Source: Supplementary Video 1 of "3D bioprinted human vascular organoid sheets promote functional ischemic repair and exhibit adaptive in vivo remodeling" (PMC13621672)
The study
The authors 3D-bioprint sheets of endothelial and smooth muscle cells, both made from human pluripotent stem cells, in a gelatin-methacryloyl/Matrigel gel. They culture the sheets for a week, then place them at the tied-off femoral artery of male BALB/c nude mice (hindlimb ischemia model) and study what becomes of the graft and the limb.

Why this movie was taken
It is live two-photon imaging of surgically exposed hindlimb muscle in an anaesthetised mouse, in the transplant region, 14 days after grafting. Both human cell types came from a GFP-expressing H1 line, so green marks graft-derived cells. Red is Texas Red-dextran (70 kDa), injected into the tail vein five minutes before imaging; it labels circulating plasma. Single merged panel, 50 frames. Scale bar 70 µm. The frame interval is not given, and it is not stated whether the frames are successive times or depths.

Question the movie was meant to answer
Where do the graft-derived cells lie relative to the circulating dextran, and is there dextran inside graft-derived structures or not?

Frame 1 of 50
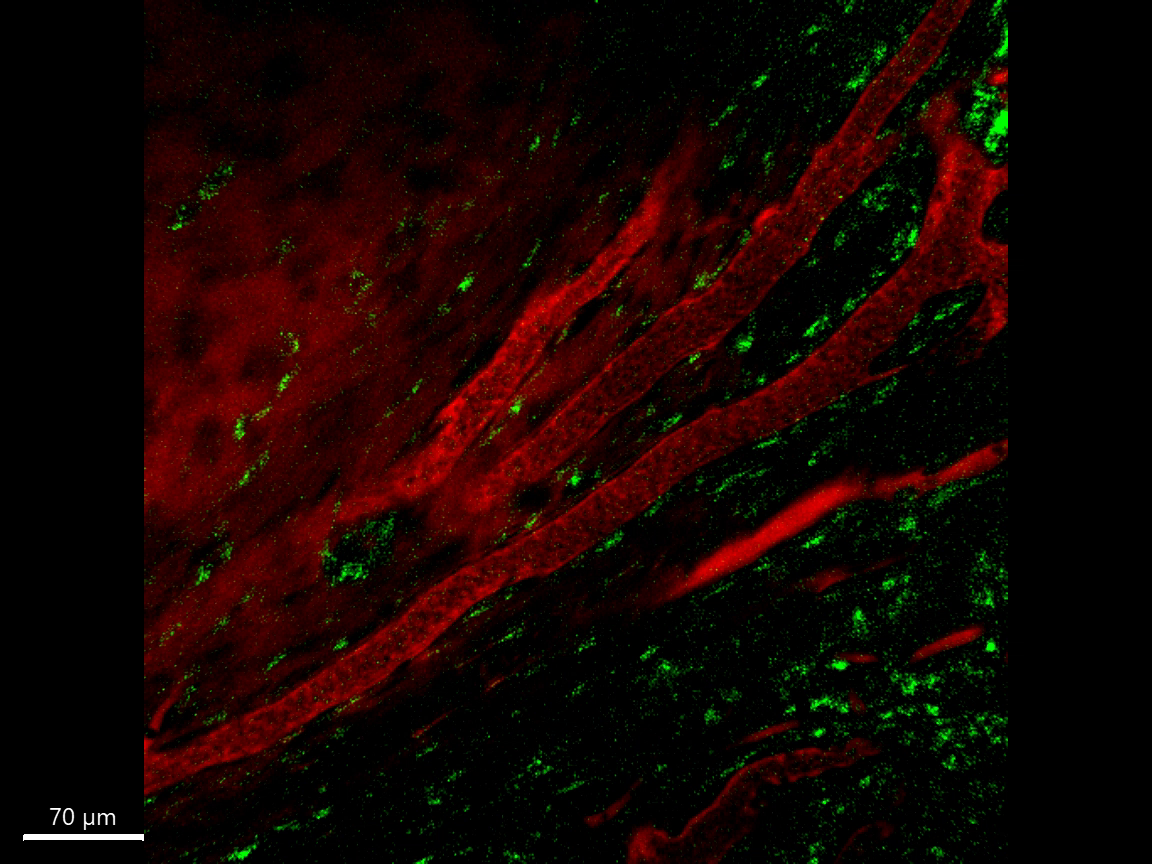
Grafted human endothelial and smooth muscle cells share this ischaemic muscle with a blood-carrying vascular network. Normally endothelial cells form the lumen lining and mural cells wrap and stabilise it. For a graft-built vessel to carry blood, its lumen must join the host's. Dextran of 70 kDa, about albumin-sized, stays largely in plasma when the endothelial barrier is tight, so dextran inside a GFP-bordered lumen would be evidence of that connection.

Fourteen days after grafting, plasma has reached several long vessels, roughly 15–30 µm wide, and a branching one. Small dark gaps mottle the dextran in the larger vessels, probably blood cells excluding the tracer; one smooth, brighter segment may hold mostly plasma. On one side, dextran also spreads diffusely between dark, cell- or fibre-sized gaps, suggesting leakage through immature or injured endothelium, although out-of-focus signal could contribute.

GFP-positive cells survive as scattered, often elongated patches, many aligned with the vessels and some touching their outer borders. None forms a continuous sleeve around a dextran-filled lumen here. The densest GFP mass lies beside the branching vessel's junction, against a small dextran-filled profile that leaves the field, so enclosure cannot be judged there; another GFP-rich area contains short dextran-filled capillary segments between its cells. One GFP-rich cluster surrounds a centre that is dextran-poor apart from a faint spot, but a single plane cannot show whether it is a lumen. The perfused vessels therefore look mostly host-derived, though thin or weakly GFP-expressing graft endothelium could escape detection.

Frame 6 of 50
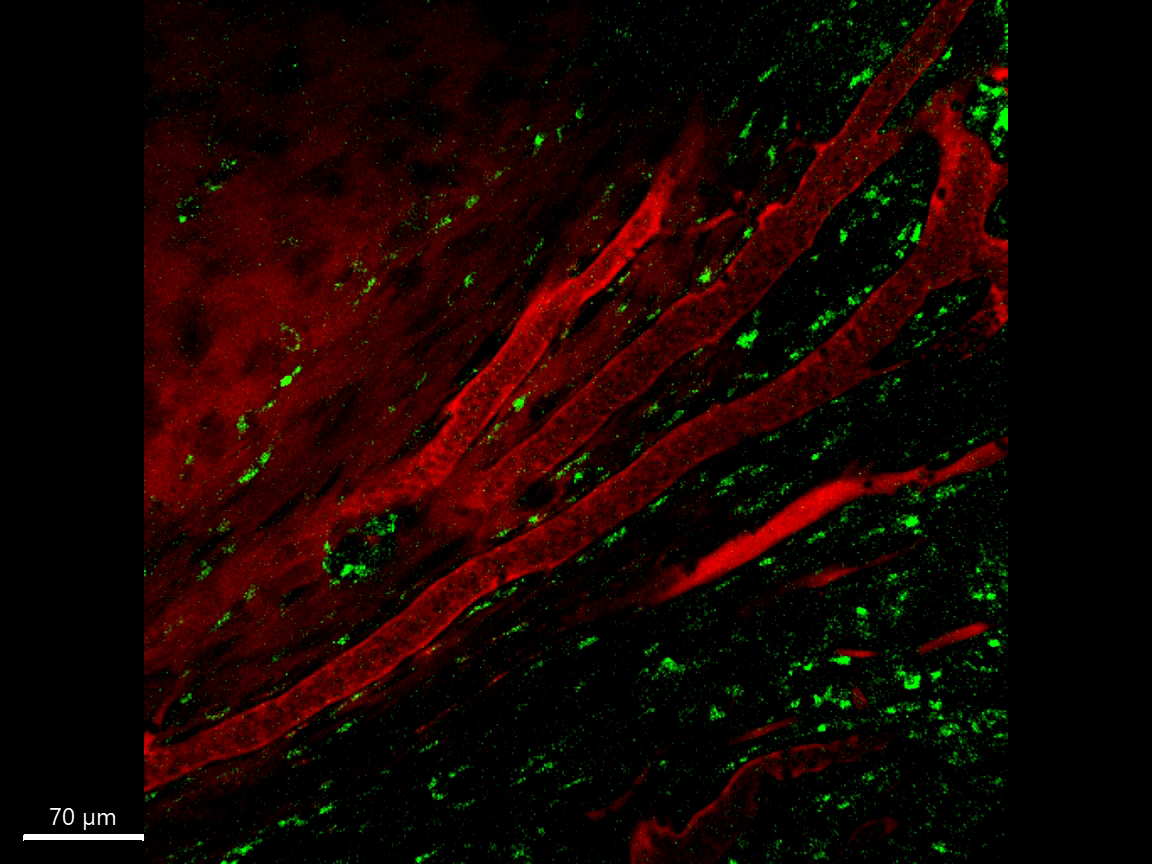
The graft cells and perfused vessels keep the same arrangement over this interval. GFP patches stay in place beside the lumens, dextran stays excluded from most of the GFP-rich ring's centre, and the diffuse dextran does not visibly spread. GFP cells look brighter and sharper now, but the view alternates between two states from frame to frame. That fits a small shift in the imaged plane, perhaps from breathing, rather than rising GFP expression, and argues against a steady sweep through depth.

In the sharper views, round dark gaps about 7 µm across reappear along the vessel walls, while the fine mottling varies. Those at the branching vessel's edge return within a micrometre or two of the same spots, but one on the wall of its neighbour has crept about 4 µm toward that vessel's blunt end. A body that slides along a perfused wall is more probably a leukocyte held by the endothelium than an endothelial nucleus, and leukocyte–endothelial contact would fit ischaemic muscle. The varying mottling would fit moving red cells, but noise or the plane shift could also produce it. The dextran-filled lumens still lack a continuous GFP lining.

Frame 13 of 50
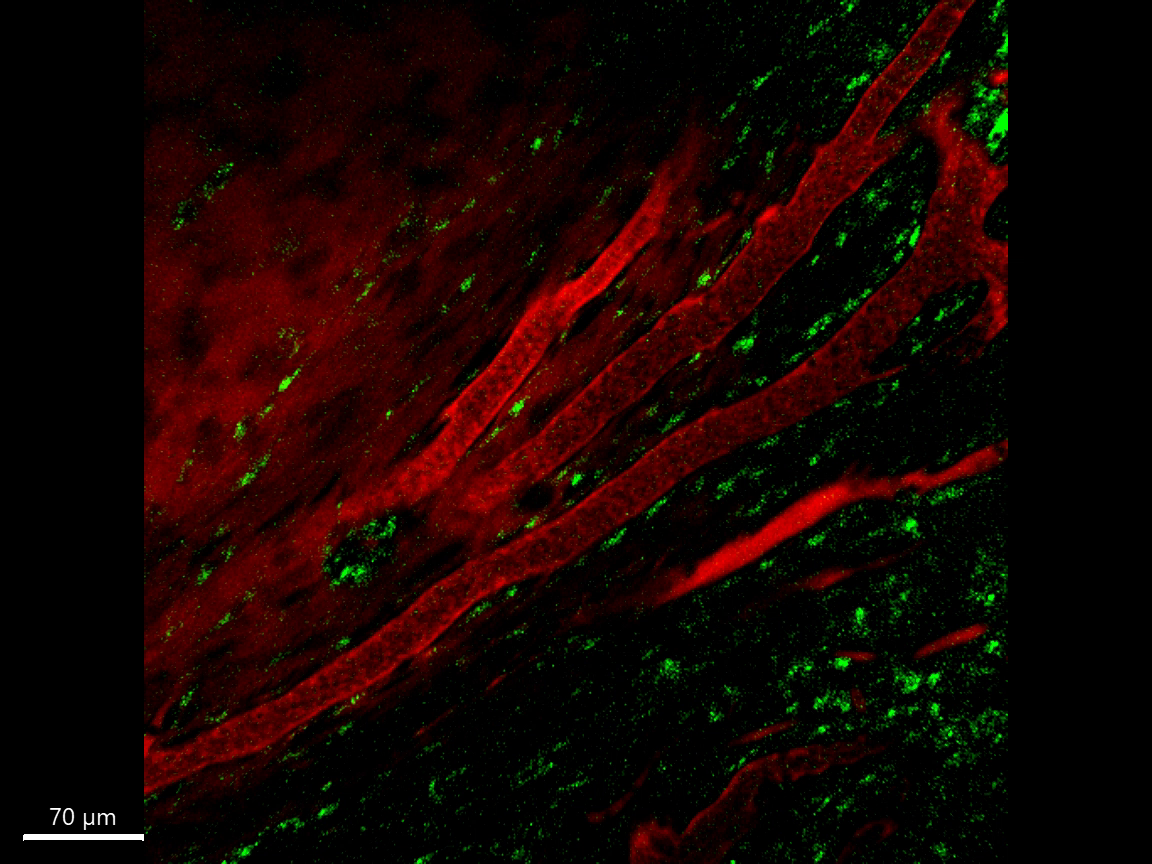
Leukocyte-like bodies creep along the inside of the perfused vessels. Dextran-free discs about 6–7 µm across, seen whenever the same plane returns, slide roughly 5–10 µm over this interval at the walls of the branching vessel and its neighbour, all away from the junction and toward the neighbour's blunt end; two more enter below the junction. In the smooth, bright vessel, one such body passes a narrow stretch, moving about 15 µm. GFP patches beside them stay put, so tissue motion does not explain this. Cells that keep contact with the wall and move this evenly probably roll or crawl on inflamed endothelium; endothelial nuclei would not travel.

The vessels appear to keep their plasma in. The tissue between the branching vessel and its neighbour stays nearly free of dextran although both lumens are filled, so their endothelium seems to hold a 70 kDa tracer. GFP-positive graft cells lie in this dextran-poor tissue, several along the vessel borders. They may be mural-like cells, but GFP cannot separate smooth muscle from endothelium, and position alone does not show that they support the barrier.

Dextran forms a thin, brighter rim along the larger vessels around a mottled core, as the plasma-rich layer of flowing blood would, though wall-bound tracer could look similar. No graft cell visibly migrates, and no GFP-lined lumen fills.

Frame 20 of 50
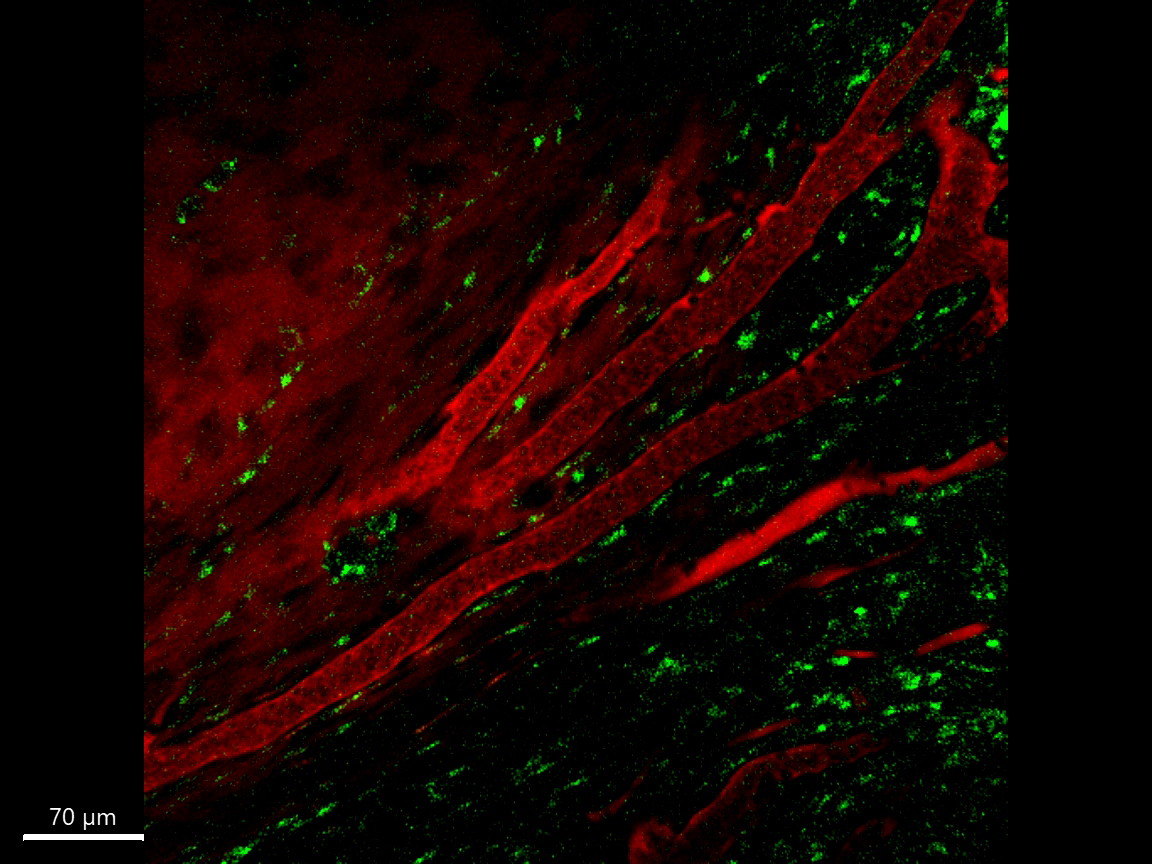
The graft and the circulation hold their arrangement: vessel widths, GFP-cell positions and the extent of diffuse dextran do not measurably change, so no vessel remodels or starts to leak visibly.

Inside the perfused lumens, small round dextran-free bodies, about 6 µm across, go on creeping along the walls. In matching planes, the one on the branching vessel's neighbour and two on the branching vessel each advance about 7–8 µm in this interval, in the same direction as before, while the core mottling rearranges every frame. This fits leukocytes rolling slowly or crawling beside faster blood. In mouse muscle venules, rolling leukocytes are defined as cells moving slower than the erythrocytes in the same vessel (PMC4010495). Without a frame interval, rolling and crawling cannot be told apart.

Within the diffuse dextran, graft cells outline a second, elongated dextran-poor profile, roughly 45 µm long. Like the GFP-rich cluster, it could be an unperfused graft tube, or graft cells around a muscle fibre or other solid tissue that excludes leaked tracer. The cluster holds only a dextran spot about 7 µm across in an otherwise dark centre. Neither fills, so an open connection to host blood remains undemonstrated here.

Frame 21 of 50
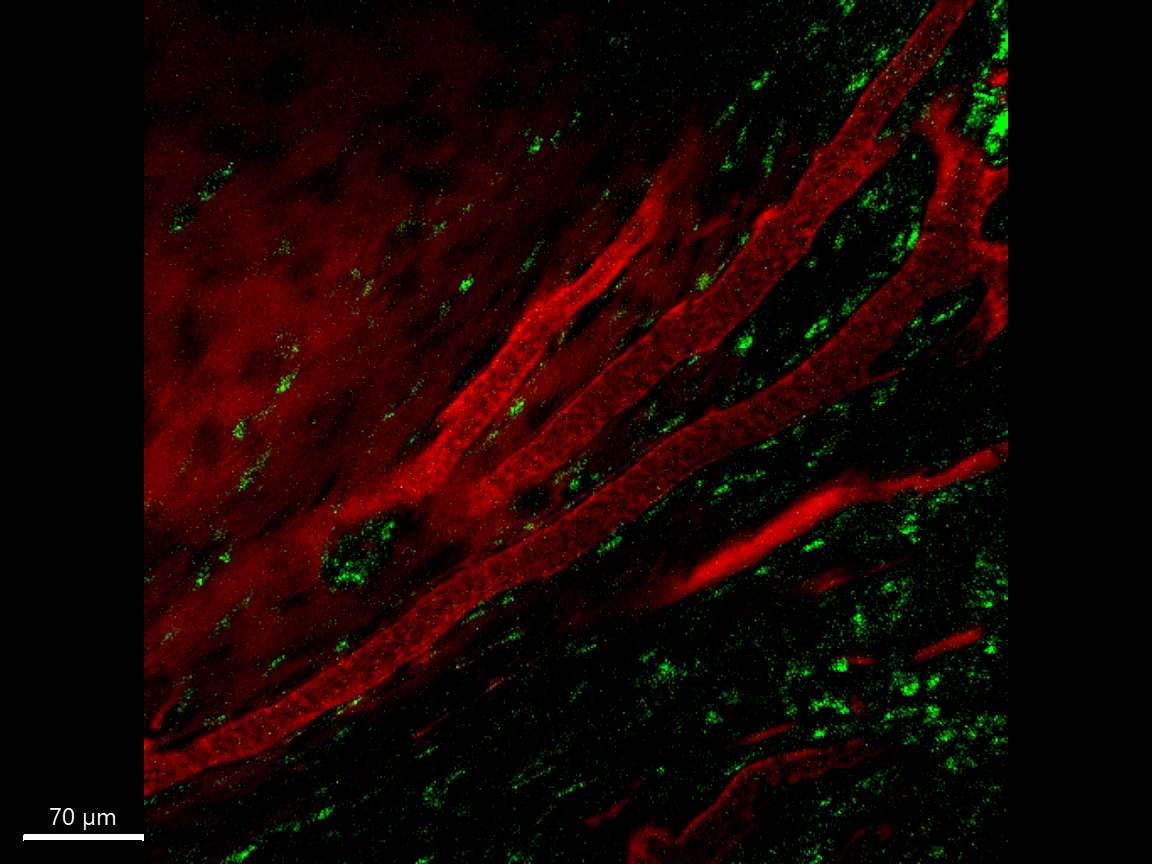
The graft and the circulation show no new behaviour over this step. The tissue shifts back to its other plane: the wall-associated dextran-free bodies drop from view, and GFP patches dim or sharpen in place without any cell travelling.

The core of the smooth, bright vessel segment stays free of fine mottling in both planes, while its neighbours remain finely mottled; the only round dextran-free bodies lie where it narrows, in the plane just left. This strengthens the idea that it holds mostly plasma and few red cells, as can happen when a side branch draws off plasma or flow is sluggish. It also makes noise alone a weaker explanation for the mottling, although a near-saturated signal could hide cells.

Beside the branching vessel, one graft cell or small cluster now appears as an elongated GFP outline about 20 µm long, with a dimmer centre. That could be cytoplasm around a nucleus as easily as a tiny lumen. It contains no visible dextran, and the larger GFP-rich ring still largely excludes tracer.

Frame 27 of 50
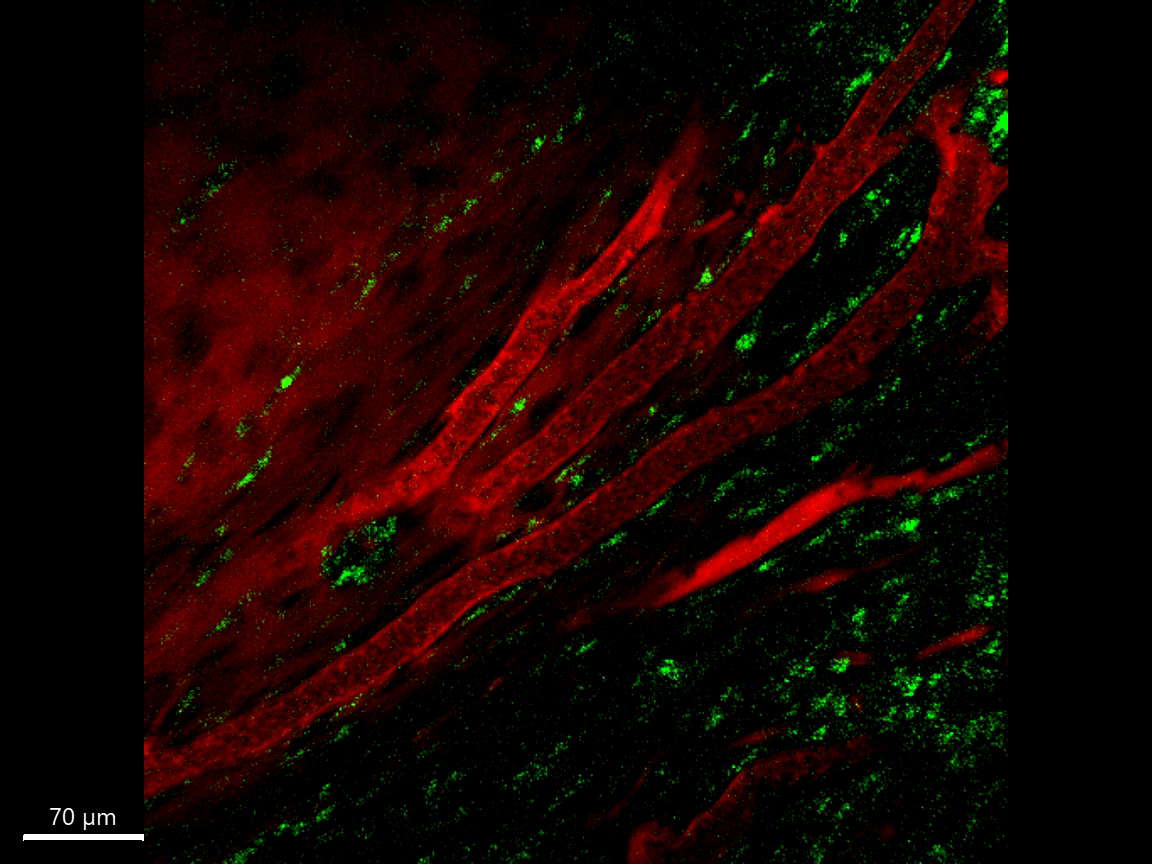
One vessel begins to change the blood it carries. At the narrow far end of the mottled vessel beside the diffuse dextran, the mottling now gives way to smooth, brighter dextran, as if cell-poor plasma were entering there; the rest of that vessel and its neighbours remain mottled. Leukocyte-like bodies still creep a few micrometres along the branching vessel and its neighbour when their plane returns.

Vessel calibre and graft positions do not measurably change. Fine capillary-like segments come into view between the branching vessel's neighbour and the diffuse dextran, while a short spur on the branching vessel fades. These are more likely existing branches entering or leaving the imaged plane than new sprouts or pruning. The view holds near one state at the end of the interval, so the earlier strict frame-to-frame alternation does not continue.

The GFP-rich ring remains mostly dextran-poor, with one spot of dextran about 7 µm across inside. A capillary cut across, leaked tracer or signal from a neighbouring depth could explain it, and it does not show plasma filling a graft lumen. GFP cells still line the outside of the branching vessel in interrupted patches, consistent with a perivascular position, but no continuous graft-derived wall encloses circulating plasma.

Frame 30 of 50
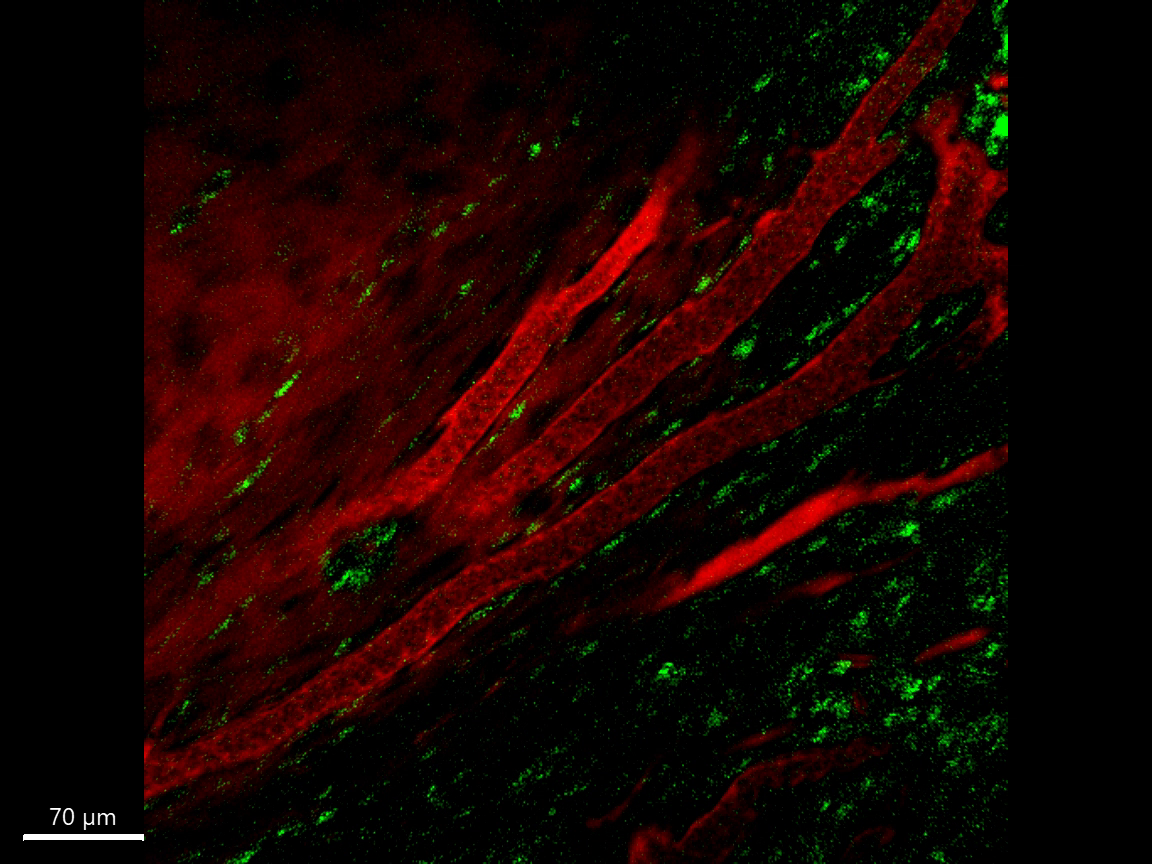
Cell-poor plasma advances down one vessel. In the vessel beside the diffuse dextran, the smooth, bright dextran has spread from the narrow far end roughly 20–30 µm toward the GFP-rich ring, replacing the mottling ahead of it. It advances in both planes and the neighbouring vessels do not brighten, so neither a depth shift nor a gain change explains it. Fewer red cells are probably entering this vessel, as uneven sharing at an upstream branch can cause, though the branch is not in view.

The perfused vessels hold their calibre and the graft cells hold their places, so neither lumen connection nor migration is evident. Switching between the two planes resumes: the thin spur on the branching vessel returns, which supports an existing branch rather than one that was pruned. In the other plane, the smooth, plasma-rich segment contains a few round dextran-free bodies; here it looks almost clear, so it probably carries sparse blood cells, some creeping along its wall.

The GFP-rich ring also reads differently by depth. Sparse GFP signal now crosses part of its dextran-poor centre, while the small dextran spot inside stays visible. This plane could graze the wall of a closed tube or cut through cells around solid tissue; either way, the ring is not filled with plasma.

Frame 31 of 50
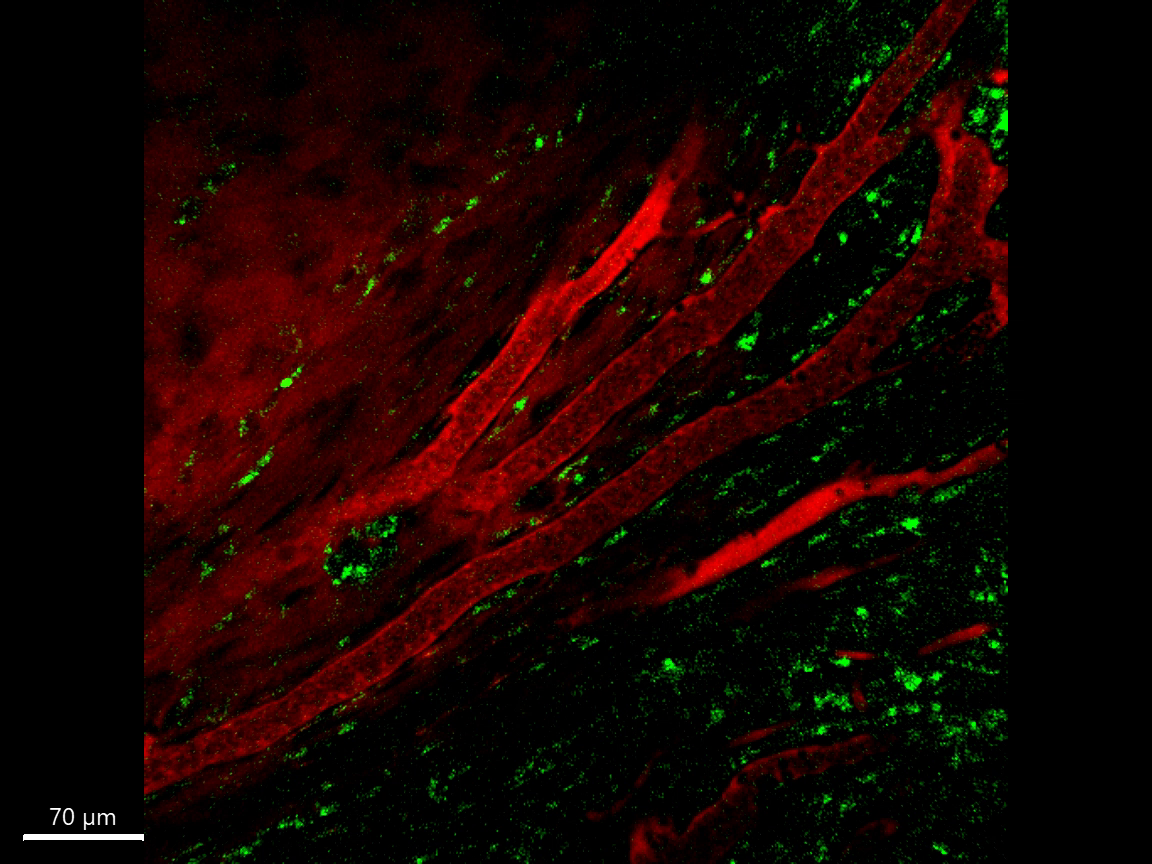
The host-looking circulation appears to be a connected network. In this plane a capillary-thin dextran thread runs from the narrow vessel beside the diffuse dextran toward the branching vessel's neighbour, where only an isolated segment showed in the frame before. Round dextran-free bodies interrupt it near the neighbour. They may be blood cells filling its narrow lumen, which would make it a cross-connecting capillary, although the join to the neighbour is not continuous here. The thread also showed when this plane was last in view, so its return fits the plane shift, not growth. The narrow vessel itself stays smooth and bright at its far end as the plane changes, and the smooth zone has crept further along it, as cell-poor plasma moving in would.

The same shift brings back dextran-free bodies at the walls of the larger vessels and in the smooth, plasma-rich segment. The one on the neighbour lies about 3 µm further along than when this plane last showed, which favours a slowly moving leukocyte over an endothelial nucleus or a freely carried red cell.

GFP cells sharpen into compact bodies outside these lumens, without visible migration. The small dextran spot in the upper part of the GFP-rich ring brightens in this plane; it was dimmer but present in the other, so it is a real structure or pocket rather than noise. Most of the ring still excludes tracer, so perfusion remains unproven.

